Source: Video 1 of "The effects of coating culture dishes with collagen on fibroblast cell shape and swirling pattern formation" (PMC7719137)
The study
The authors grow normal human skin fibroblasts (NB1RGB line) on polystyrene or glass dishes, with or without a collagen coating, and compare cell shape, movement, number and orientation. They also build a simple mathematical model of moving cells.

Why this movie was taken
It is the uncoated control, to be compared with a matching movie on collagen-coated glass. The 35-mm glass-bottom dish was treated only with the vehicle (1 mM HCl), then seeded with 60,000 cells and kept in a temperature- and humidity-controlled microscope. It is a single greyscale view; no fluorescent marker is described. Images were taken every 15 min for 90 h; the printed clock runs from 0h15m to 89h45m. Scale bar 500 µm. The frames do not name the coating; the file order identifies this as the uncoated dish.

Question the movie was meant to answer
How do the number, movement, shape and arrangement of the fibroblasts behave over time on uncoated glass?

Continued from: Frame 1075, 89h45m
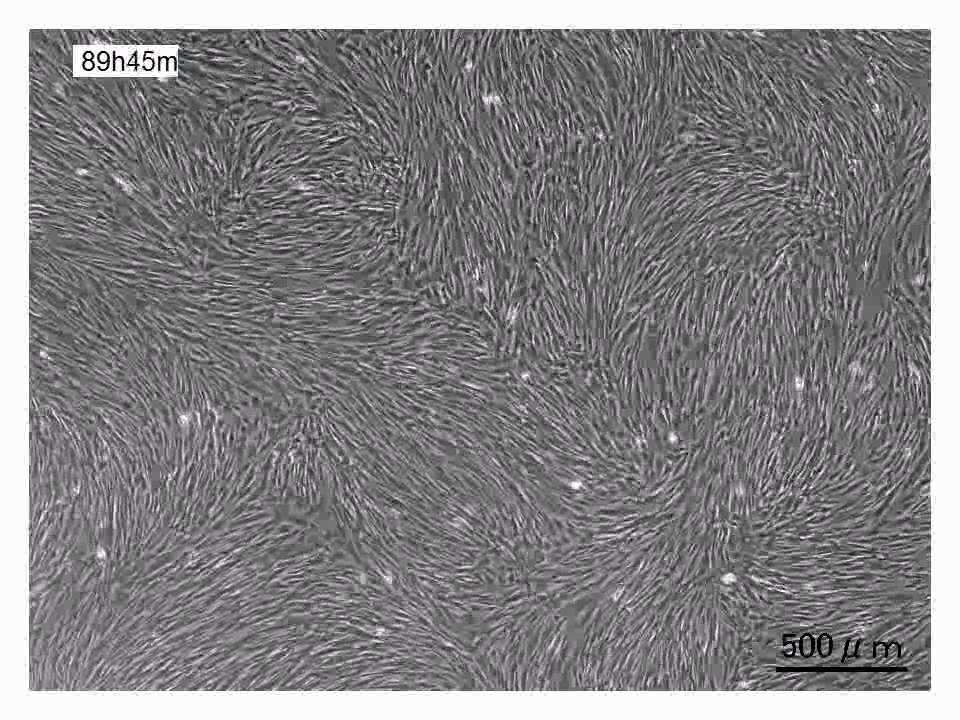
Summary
Human skin fibroblasts grip the glass through adhesions, crawl, divide and use their neighbours' flanks as guides. At 0h15m most cells are already spread, sparse and randomly oriented. Bright, unspread bodies mostly disappear by about 6 h, probably through late attachment and some loss. Rounded, probably mitotic cells reappear from about 15 h, crest at 19–21 h, ebb near 26h30m and jump again at 32 h to a burst that peaks near 35h30m and stays high to about 40 h. By 37h15m the cells form short chains and parallel groups, but crawling keeps breaking these up. From about 52–56 h these groups merge into broader patches as gaps close. From about 65 h the cells form curved streams, and by 73h15m packed neighbours largely hold the regional pattern while small mismatches still remodel. Division and crawling both slow after about 80 h. At 89h45m the cells form a near-confluent sheet of slender, locally parallel spindles. Proliferation probably supplies the contacts, and crawling along neighbours turns them into order.

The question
Number: dark cell bodies rise about fourfold, an approximate figure because packed cells are hard to separate, and the gain slows after about 80 h. Movement: cell bodies shift roughly 25 µm/h over half-hour steps until about 50 h, 20 µm/h at 56–76 h and 12 µm/h near the end; these are template displacements, not followed cell paths. Shape: short spindles and stars lengthen within nine hours and end as slim, closely packed spindles. Arrangement is the clearest result: parallelness within about 200 µm stays low until about 50 h, then triples by the end. Local direction also becomes lasting, with its similarity over six hours rising from about 0.35 on the second day to 0.86 near 81 h. Order across the whole field stays weak. Crowding and alignment rise together, which does not prove cause. The matching collagen movie starts slightly denser, crawls more slowly at first and ends with similar density and local order, but with one field of each a coating effect cannot be judged.

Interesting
First, the mitotic fraction falls with crowding. Rounded cells per view are similar at about 37 h and 75 h while dark bodies nearly double, and they roughly halve by 86 h. Confidence is good for the fall in rounding, moderate for its cause, because rounding may shorten and nutrients may run down. EdU and phospho-histone H3 labelling per nucleus, with and without fresh medium, would test this.

Second, mismatched directions persist: the upper-left swirl and the converging fan last for many hours, and bright cells sit at one border near the end. These may act like topological defects. In myoblast sheets, cells pile up and form a second layer at stationary defects (PMC10019763), whereas 3T6 fibroblasts become denser at ring-like defects probably through local division, not inward migration (PMC10372565). Persistence is well supported; squeezing upward is a guess. Orientation mapping and confocal depth imaging could test it.

Third, division comes in waves early on, and the collagen dish shows crests near 20 h and 35 h with a lull near 26 h too. Shared handling, such as reseeding, probably sets this timing. In contrast, the small groups of rounded cells seen around 69h30m and 79h15m need no special cause: neighbours round up within an hour of each other about as often as chance predicts, though a few true groups would escape that comparison. FUCCI reporters and lineage tracking would separate these.

